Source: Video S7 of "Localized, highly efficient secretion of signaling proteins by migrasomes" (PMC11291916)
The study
The authors use mouse L929 cells grown on fibronectin to study migrasomes, large vesicular structures that form on retraction fibers, the thin membrane tethers at the trailing edge of migrating cells. They ask how secretory and signaling proteins come to be in migrasomes, using light and electron microscopy and biochemistry.

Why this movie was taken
It is one of a set of live recordings comparing untreated cells with cells given 10 µM GLPG0187, a broad-spectrum integrin receptor antagonist used to inhibit migration. Cells stably express GFP-Rab11a (yellow), a marker of recycling endosomes, which carry secretory cargo. They are also stained with wheat germ agglutinin (WGA, cyan), a lectin that binds sugars on membranes and shows the cell outline. Top row: control; bottom row: GLPG0187. Left column: GFP-Rab11a alone; right column: GFP-Rab11a plus WGA. One frame every 10 min, from 00:00 to 05:00 (HH:MM clock in each panel). The stated scale bar is 20 µm, but no bar is visible in the first and last frames.

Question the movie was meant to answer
How is Rab11a distributed within the cell over time, and does this differ between control and GLPG0187-treated cells?

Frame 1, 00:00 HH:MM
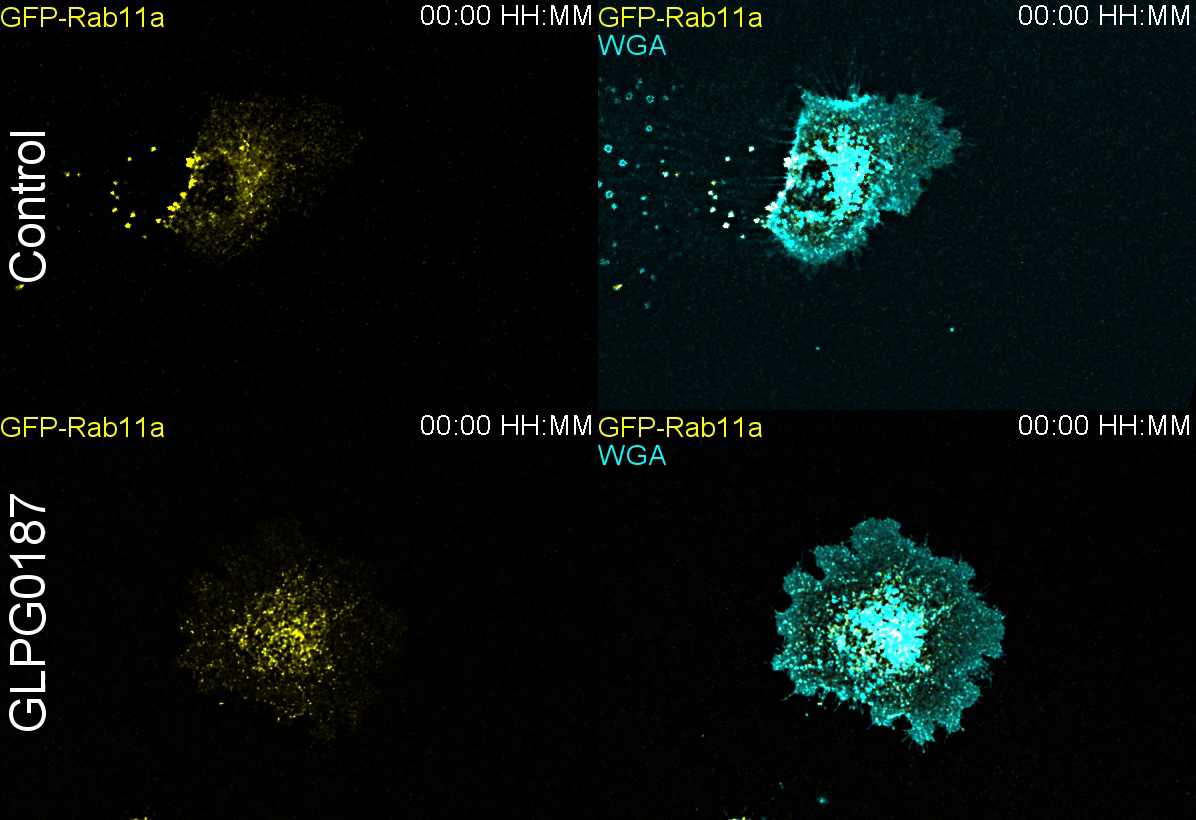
A migrating L929 cell grips fibronectin through integrins, pushes a lamella forward and pulls its rear off the substrate, leaving retraction fibers on which migrasomes swell. Inside, Rab11a marks recycling endosomes, carriers that return membrane and secretory cargo to the surface. The experiment asks whether where these carriers go depends on migration, by blocking integrins with GLPG0187.

The control cell is already polarized and has evidently been moving: it spreads a broad lamella on one side, while fine WGA-stained fibers and vesicles trail from the opposite, straighter edge. Its Rab11a is split between faint puncta through the cell body and intense clusters along that rear edge. The nearest vesicles on the fibers, probably migrasomes, are also strongly Rab11a-positive, so rear carriers may be feeding them. Many farther ones are WGA rings with little Rab11a; they may have lost the signal with age, never loaded it, or come from another cell. The large WGA mass beside the nucleus, on its lamella side, is probably Golgi and endocytosed lectin.

The treated cell is still spread, but its lobed lamella extends all round, with no clear rear or attached trail. Its Rab11a puncta gather around the cell center, without a cluster at any edge. One frame cannot show whether either pattern persists.

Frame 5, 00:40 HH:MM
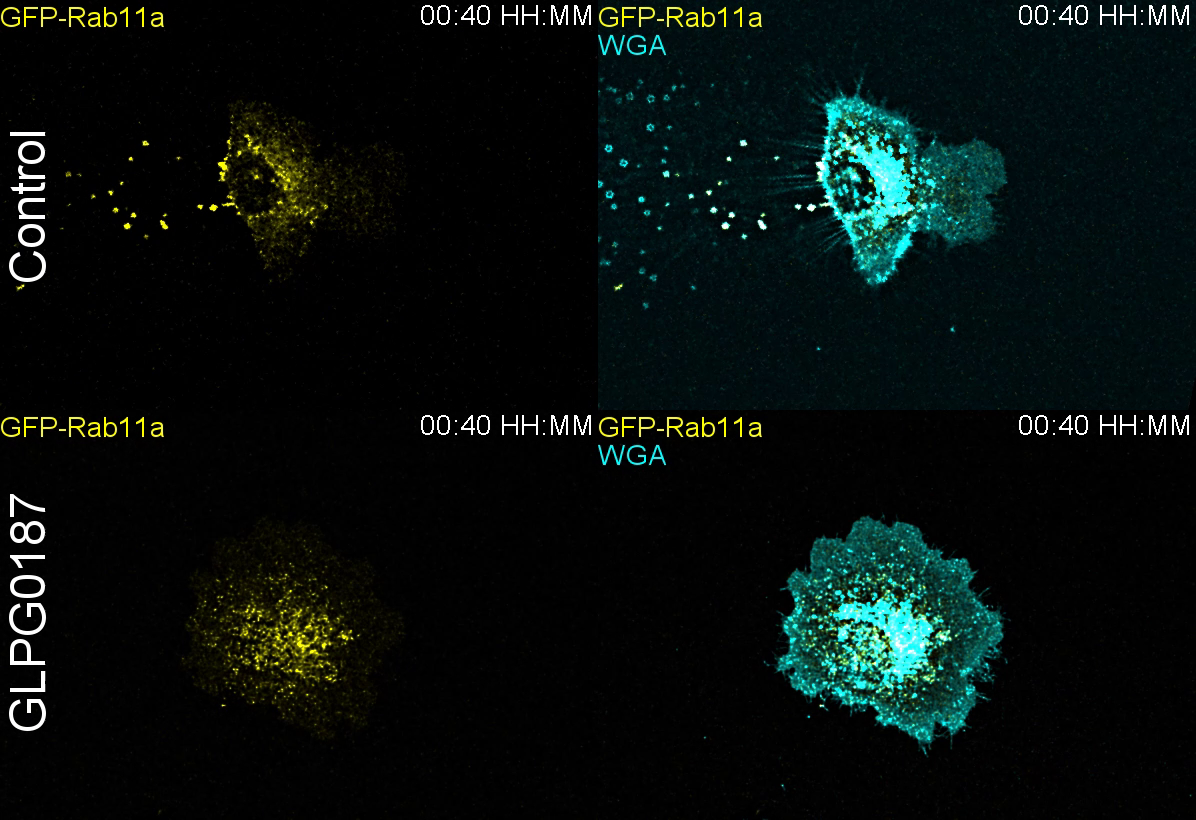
The control cell is turning its rear clusters of Rab11a into material left outside the cell body. Over 40 minutes it advances by roughly a fifth of its width, and the rear edge peels away, drawing out a denser fan of retraction fibers. By 00:30 a large Rab11a- and WGA-positive vesicle, apparently two joined clusters, sits where the lower rear corner had been. By 00:40 a second lies closer to the cell, and a third cluster still hangs from the edge by a bright thread. This supports rear carriers loading nascent migrasomes, although 10-minute sampling cannot tell clusters left in place from carriers moving out along fibers. Other clusters still line the advancing rear, so carriers probably keep being supplied or held there. Older vesicles on the fibers remain bright, which argues against rapid Rab11a loss.

The front is less settled: the cell extends and withdraws competing lobes before one forward lamella dominates, yet the Rab11a clusters stay at the rear throughout.

The treated cell reshapes its margin without net movement or a fiber trail. A fine row of weak Rab11a puncta lines one concave stretch of its margin at 00:10 to 00:20 and is lost by 00:40, but most puncta remain central, as expected if lasting rear accumulation depends on migration or polarity.

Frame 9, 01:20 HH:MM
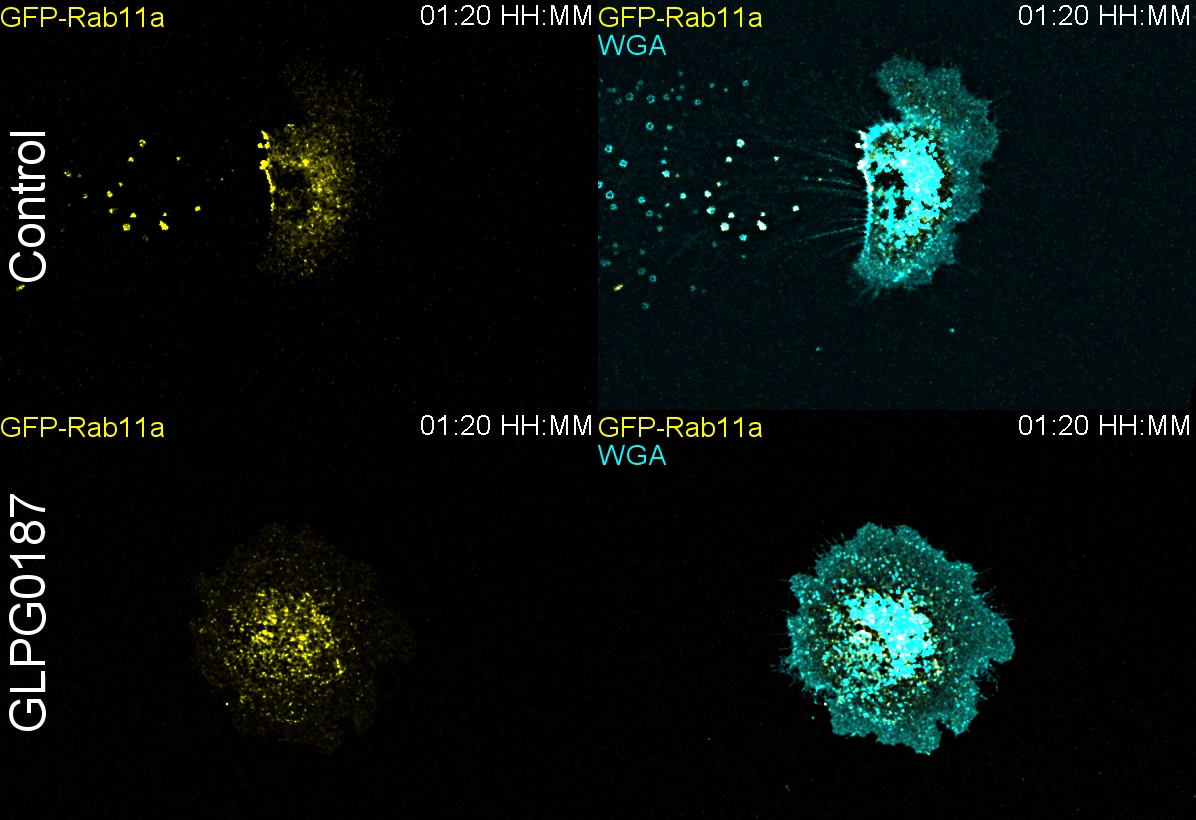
The control cell keeps Rab11a carriers at its rear while it hunts for a front, so rear enrichment does not seem to follow any one protrusion. The forward lamella collapses by 00:50, a side lobe spreads by 01:00 and folds back by 01:10 into a thick WGA-rich edge, probably a ruffle, and then a new lobe grows diagonally forward. Meanwhile the rear creeps ahead, lengthening the fibers, and Rab11a gathers into a nearly continuous band along the upper half of the rear edge. Carriers are probably docking there or being held beneath the membrane, though surface Rab11a pulled along with the edge would look similar.

Few new Rab11a-bright vesicles appear on the fresh fibers, so enrichment precedes or outpaces release. The cluster that hung from the edge by a thread at 00:40 is gone by 00:50, probably retracted into the cell, while the two vesicles already free of the edge stay fixed. Release therefore seems to require that the link to the cell gives way or lengthens.

The treated cell still reshapes its margin without forming a rear, and its Rab11a remains central.

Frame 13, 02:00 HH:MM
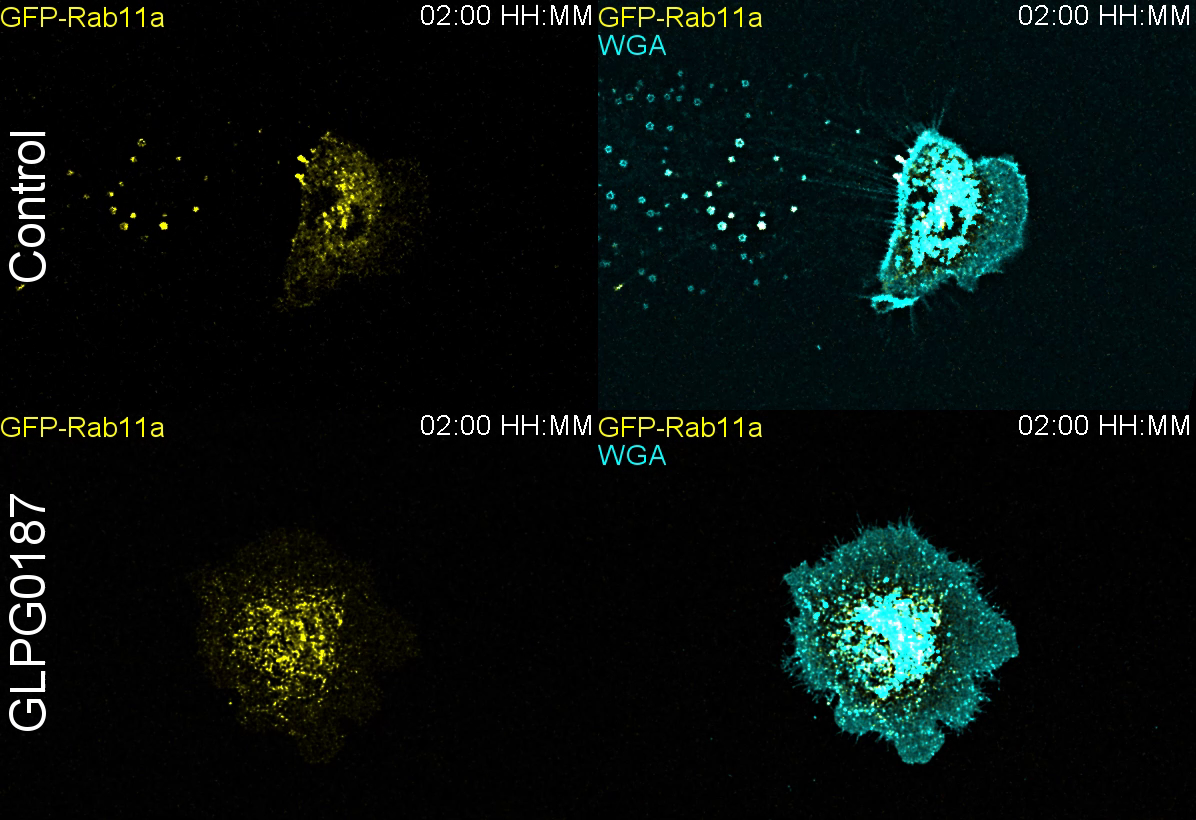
The control cell concentrates its rear Rab11a carriers into fewer sites while it keeps searching for a direction. The band of 01:20 breaks up, and by 02:00 two strong clusters remain on the upper rear edge, protruding at the bases of the fibers. The rest of that edge still has a strong WGA rim, so Rab11a enrichment is not simply a matter of dense or folded membrane. As the rear creeps ahead, a small Rab11a-positive vesicle is left where the top of the band had been. The band's remaining signal was probably withdrawn or dispersed, since puncta also become brighter near the nucleus.

A second kind of vesicle is forming farther back. At sites the edge left during the first 20 minutes or before, new WGA-positive vesicles swell over an hour later, almost without Rab11a. They probably bud from old fibers that no carriers entered, so low Rab11a need not mean loss with age.

Protrusion is fast by comparison. A broad fan at 01:30 gives way to a side lobe that stretches backward by 01:50 and collapses within ten minutes as a new front lobe spreads. The backward lobe carries only faint Rab11a, so pointing backward is not enough; clusters seem to need the retracting, fiber-bearing edge.

The treated cell only remodels its margin, and its Rab11a stays central.

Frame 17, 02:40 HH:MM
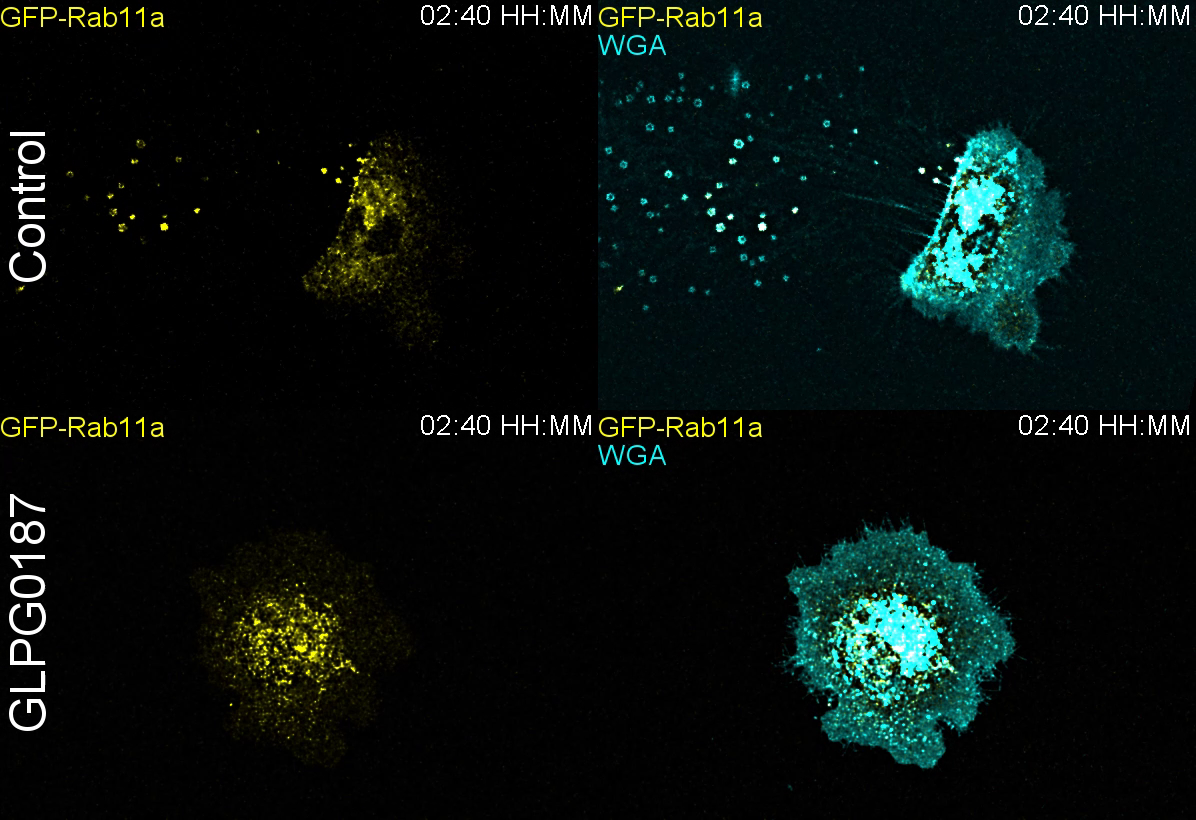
The control cell has now let go of some Rab11a-rich membrane that it had been carrying along its rear. From 02:00 to 02:30 the upper rear clusters move forward with the edge, swelling by 02:20 into a strong patch at the upper corner. Then, within ten minutes, the edge pulls ahead and two bright Rab11a- and WGA-positive vesicles remain close to where the main cluster was. The outer one is clear of the edge, while the inner one lies almost against it and may still be attached; smaller specks lie near the edge. This favors clusters being left in place, probably as young migrasomes, over carriers travelling out along fibers, and makes the rear band look like a reservoir that is shed in steps.

Fibers along the middle rear lengthen with little Rab11a, and the lower corner is rich in WGA but only faintly Rab11a-positive, so a retracting edge alone is not enough. Farther back, more vesicles with WGA but little Rab11a swell along the trail. At the front, the dominant lobe still swings from forward to diagonal and back.

The treated cell sheds nothing visible and keeps its Rab11a central.

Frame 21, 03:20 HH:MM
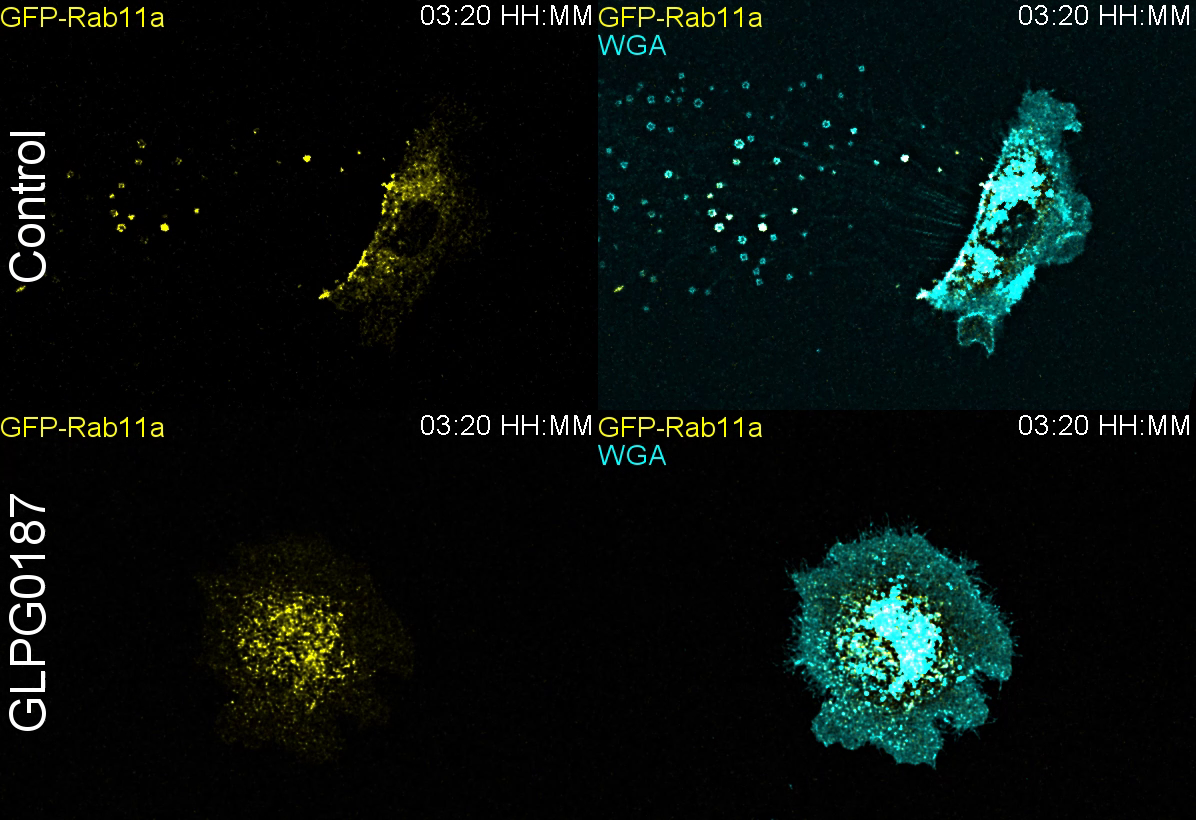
The control cell has recharged its rear with Rab11a, first briefly on the upper half and then along the lower half. An upper patch strengthens at 02:50 to 03:00 and thins by 03:10. The lower edge and its corner were rich in WGA but dim in Rab11a at 02:40. A small lobe spreads from the corner at 02:50 and folds back by 03:00, then clusters brighten there from 03:10, forming a broken band and an intense tip by 03:20. Loading may therefore lag behind retraction and shift between sites, with carriers probably arriving or being captured locally, though gathering of Rab11a already at the edge would look similar.

The two upper vesicles part ways. The inner one moves forward with the edge and merges into it by about 03:10, so it was probably still tethered and reabsorbed. The outer one stays outside and enlarges in both Rab11a and WGA, so it is probably a migrasome still gaining membrane. Between 03:10 and 03:20 it jumps away from the cell while older vesicles stay put, perhaps because its link toward the cell slackened or broke and the fiber behind it recoiled.

The leading side shows different lobes in successive frames, and its diagonal lobe largely collapses by 03:20. The treated cell still remodels its margin with Rab11a central; fine WGA-positive spikes fringe the side opposite its notch, without Rab11a clusters.

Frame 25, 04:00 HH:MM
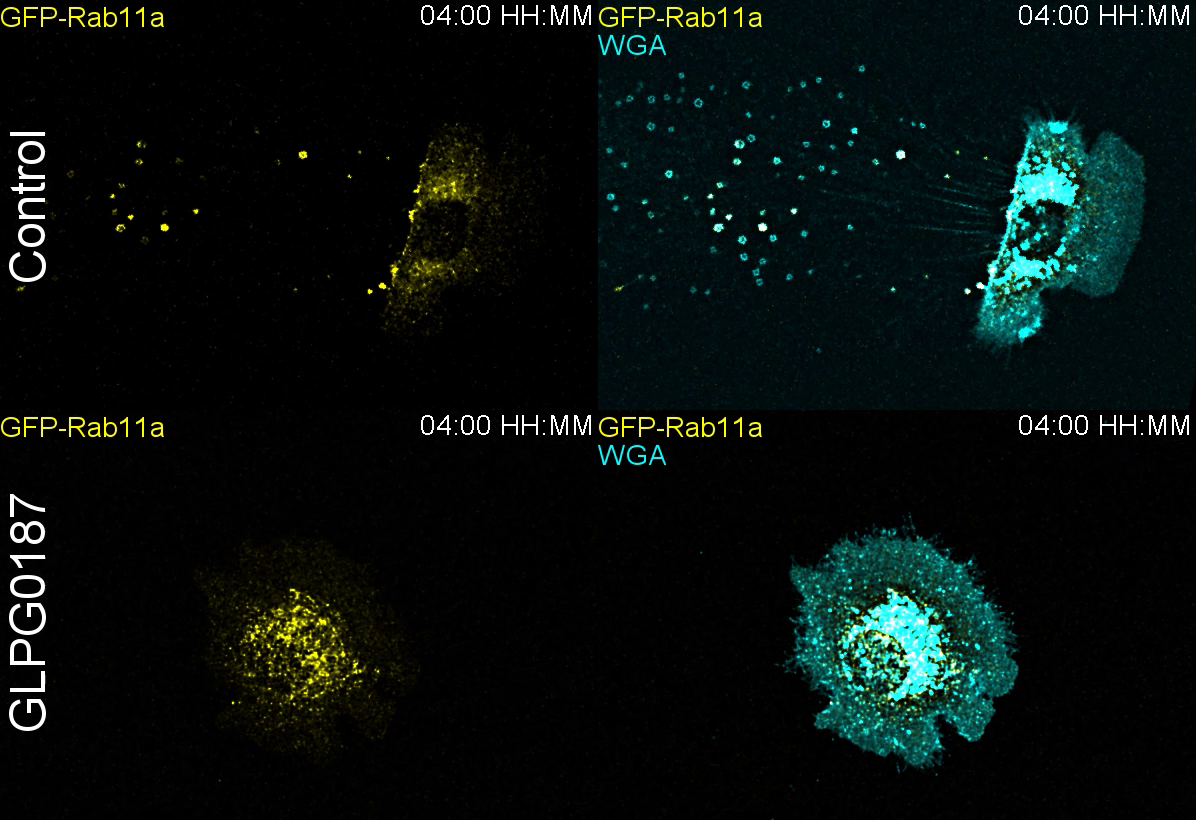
The control cell appears to be shedding part of the Rab11a it had loaded at its lower rear. The intense tip first moves forward with the edge, is drawn out by 03:40, and resolves into separate clusters at 03:50. From then to 04:00 the outer cluster stays in place and the inner one shifts only slightly forward, while the edge advances farther and leaves both bright Rab11a- and WGA-positive vesicles just behind it. This sequence of gathering, tethering and leaving behind again favors clusters becoming young migrasomes, though thin fibers may still connect them and they could be reabsorbed.

The outer upper vesicle settles by about 03:40, consistent with fiber recoil rather than continued transport. It keeps enlarging: by 04:00 its WGA-positive area has nearly doubled since 02:40, with Rab11a growing alongside. Membrane may flow in along its fiber or carriers may still arrive; ten-minute sampling cannot say which.

At the front, a large lobe spreads by 03:30, collapses by 03:40 into a WGA-rich edge with fine fibers ahead of it but no Rab11a clusters, and is replaced by two side lobes, then another front lobe. Brief retraction with fibers is therefore not enough; Rab11a capture probably needs a lasting rear.

The treated cell's Rab11a stays central while its margin deepens one notch.

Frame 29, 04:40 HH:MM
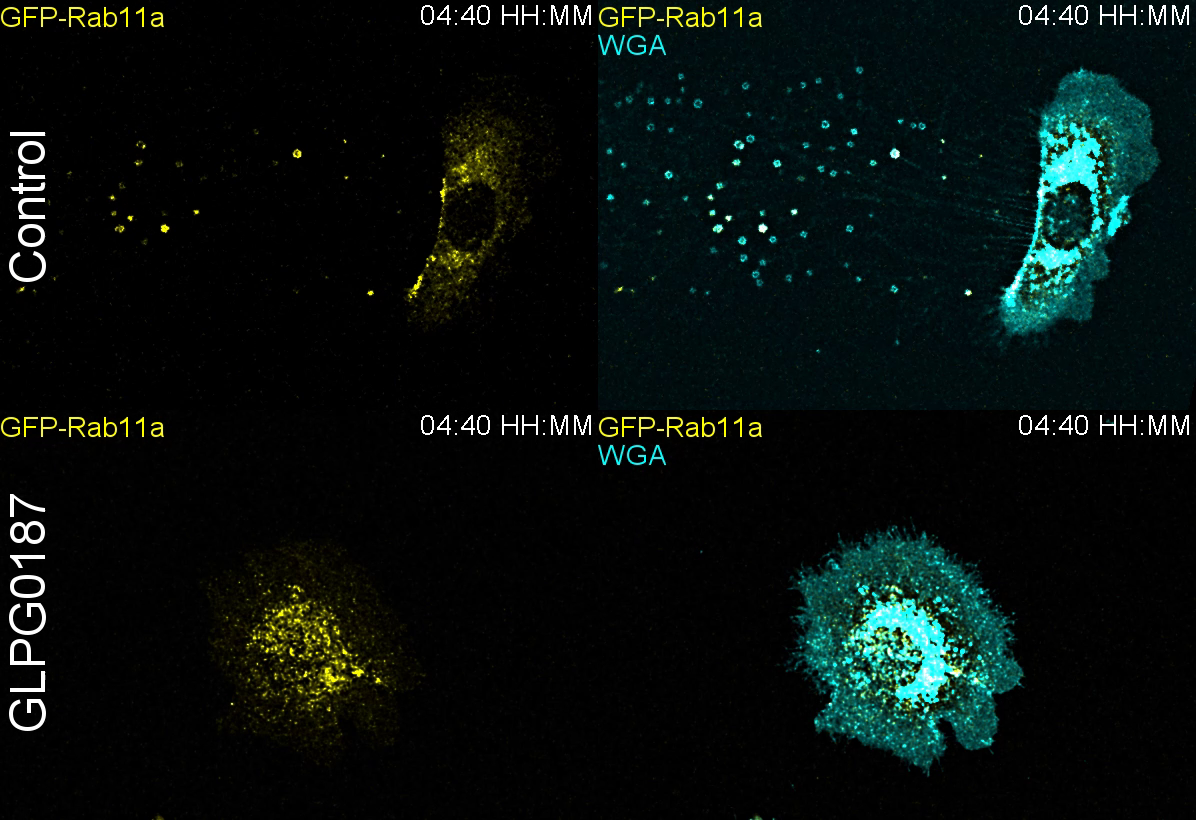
The control cell is leaving only part of its lower-rear Rab11a behind. The outer vesicle stays fixed from 04:00 to 04:40 while the rear edge advances, so it is probably a young migrasome. The inner vesicle instead moves forward with the edge and by 04:40 cannot be told apart from a bright Rab11a band there, so it was probably still tethered and was pulled back in. Being left behind therefore seems to depend on how firmly a cluster is anchored, perhaps by its own adhesion to fibronectin; in other cells, integrins gathered at the base of migrasomes hold them to the matrix [PMC5674152]. The upper rear clusters thin out without an obvious new vesicle, which suggests dispersal or withdrawal.

At the front, different lobes still appear in successive frames, and collapsed lobes leave WGA-rich folds without Rab11a clusters.

The treated cell still has its notch. Some Rab11a puncta gather on the notch side of its center by 04:40, but most stay well inside the margin, so internal rearrangement continues without rear accumulation or shedding.

